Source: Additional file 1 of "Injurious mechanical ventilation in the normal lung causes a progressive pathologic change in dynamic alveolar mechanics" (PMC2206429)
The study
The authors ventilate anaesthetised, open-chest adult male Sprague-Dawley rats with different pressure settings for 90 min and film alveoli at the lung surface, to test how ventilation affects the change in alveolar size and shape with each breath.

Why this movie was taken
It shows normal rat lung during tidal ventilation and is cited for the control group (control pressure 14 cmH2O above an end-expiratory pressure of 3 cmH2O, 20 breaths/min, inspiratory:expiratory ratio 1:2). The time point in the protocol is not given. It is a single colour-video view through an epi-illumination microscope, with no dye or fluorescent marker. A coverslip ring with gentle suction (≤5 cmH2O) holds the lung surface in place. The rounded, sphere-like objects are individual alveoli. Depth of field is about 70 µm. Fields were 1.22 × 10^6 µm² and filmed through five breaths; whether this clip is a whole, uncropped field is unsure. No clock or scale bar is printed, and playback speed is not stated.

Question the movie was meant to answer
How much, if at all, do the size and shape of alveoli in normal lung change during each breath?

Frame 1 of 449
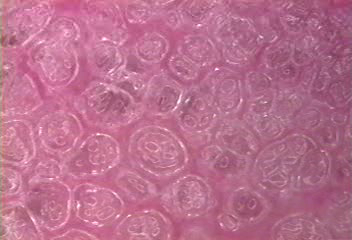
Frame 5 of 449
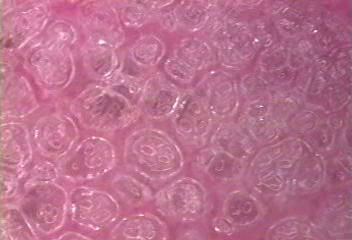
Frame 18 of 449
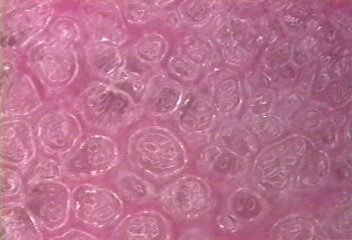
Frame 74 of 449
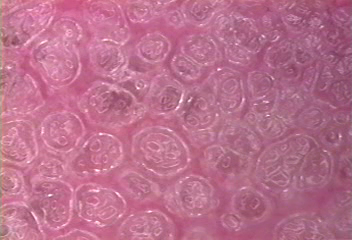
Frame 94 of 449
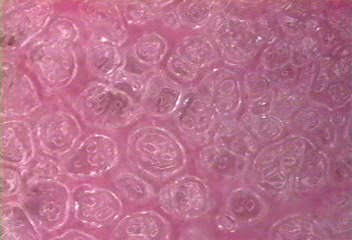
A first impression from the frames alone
The largest outlines may be too big to be single rat alveoli. Seen: the central outline spans about one-sixth of the image width and the very large one about one-fifth; several contain multiple closed loops. Calculation from the background: if this is the whole 1.22 million square micrometre field with square pixels, the width is about 1.3 mm, making these outlines roughly 220 and 270 micrometres across. Established knowledge: rat alveoli are usually around or below 100 micrometres. Inference: they could be terminal sacs or ducts with several alveoli opening inside, overdistended airspaces, or ordinary alveoli in a cropped field. If they are multi-alveolar units, the outline size change is not an alveolar size change.

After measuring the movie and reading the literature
Two outsized lung outlines; their true size unknown
Two of 37 complete outlines in this rat-lung movie are far larger than the typical one, but no scale is printed, and the 220-270 micrometre sizes rest on a full-field assumption that disagrees with the airspace counts in the paper's scale-barred figures.

Whether the biggest outlines in this control movie are single alveoli cannot be settled here. The clip has no scale, and nothing was sectioned or scanned beneath these outlines.

What is seen: the central outline covers 15.9% and the very large one 21.6% of frame width. Among 37 complete hand-drawn outlines, the very large one has about 4.6 times and the central one about 2.8 times the median area, although two others are nearly as big as the central one. Their interior patterns return in all five breaths.

The 220-270 um sizes need the clip to be a full 1.22 mm2 field. Then there would be only 43 airspaces per mm2, and six of six vertical lines touch only five to seven outlines. The authors give about ten per line, about 1 mm long, and Fig 1b shows about eleven. Fig 2, of nearly the same frame shape, has a bar implying only about 0.26 mm2. Matching the clip to the densities of Figs 1 and 2 gives about 100-125 um for the central outline and 125-160 um for the very large one. This is inference. My figure counts are by eye, the two figures differ by 1.6 times, no crop edge is visible, and the argument fails if this lung's airspaces are really enlarged.

Loops do not decide the matter. All three alveoli traced by the authors in Fig 2 contain them by eye, as do airspaces in the injured-lung movie. Against that, a strict automatic count marked both large outlines but only one of twelve others. It misses loops visible by eye, so I give it little weight, but it does not support my view that loops are equally common in small outlines. What the loops are is untested.

Breathing does not separate the large outlines either. The very large one kept its size in five of five breaths, as did two ordinary outlines, while the central one grew 4-8%, as some ordinary ones did. A brightness step divides the very large outline in ten of ten phases, and Fig 2 has one compound-looking outline. Two adjoining airspaces are plausible; a wall is not shown. A duct is less likely, since cleared mouse lung has alveoli directly beneath the pleura and ducts deeper, but it is not excluded in rat.

The nearest paper opened, from the same laboratory (PMC2556747), does not address this in the passages read. Skewed alveolar sizes are known in rabbit. What remains is a scale inconsistency and one odd outline.

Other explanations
(1) Full field with truly enlarged airspaces (suction, attachment at end inspiration, overdistension): about 20%. For: stated field size and no visible crop. Against: the authors' line count and scale-barred Figs 1-2; control peak pressure about 16 cmH2O.
(2) Duct ends or sacs with several alveoli opening inside: about 20% for the very large outline, about 10% for the central one. For: size; the strict loop counter marked both large outlines (2 of 2) but only 1 of 12 others; the very large outline did not enlarge with breath in 5 of 5. Against: that counter undercounts; several ordinary outlines also showed 0% (L2 and L4, 5 of 5 breaths); cleared mouse lung has a uniform alveolar layer under the pleura with ducts deeper, rat depth not given in the passages read.
(3) Loops are only reflections: cannot be separated; persistence fits both.
(4) Non-square pixels: about 10% effect on width, inferred from frame size, minor.

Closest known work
Nearest: PMC2556747 (opened, passages). Same laboratory, rats, microscope and field; about 10 alveoli per line of about 1 mm; discusses depth and suction limits, not the identity of large outlines in the passages read.
PMC7035422 (opened, passages): cleared fixed lung; uniform subpleural alveoli (37.6 um in mouse) over perpendicular ducts (outer 159.5 um in mouse); ducts also seen in rat, no rat sizes in the passages read.
PMC3966245 (opened, passages): rabbit in vivo, right-skewed alveolar areas. Same skew, no test of what large outlines are.
PMC7105828 (opened, passages): Nieman-group review separating alveolar from ductal strain and citing daughter alveoli.
PMC4069582 (opened): rat alveoli stable in size over a wide pressure range.
PMC2151879: search hit only, not opened.
Left as new: only the inconsistency between the stated field and the figure scale bars or this clip's density, and one unexplained, possibly compound outline. Size skew itself is known.

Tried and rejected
Interior loops as an alveolus count: not usable; the automatic counter undercounts and ridge fraction does not separate classes or even all gaps. Breathing as a separator: very large 0% in 5 of 5, but ordinary outlines L2 and L4 did the same; the earlier free trace of the very large outline was unreliable. Border evidence of cropping: none. Fig 4 histology: not registered to the filmed spot. Literature search for optical origin of loops: nothing relevant.

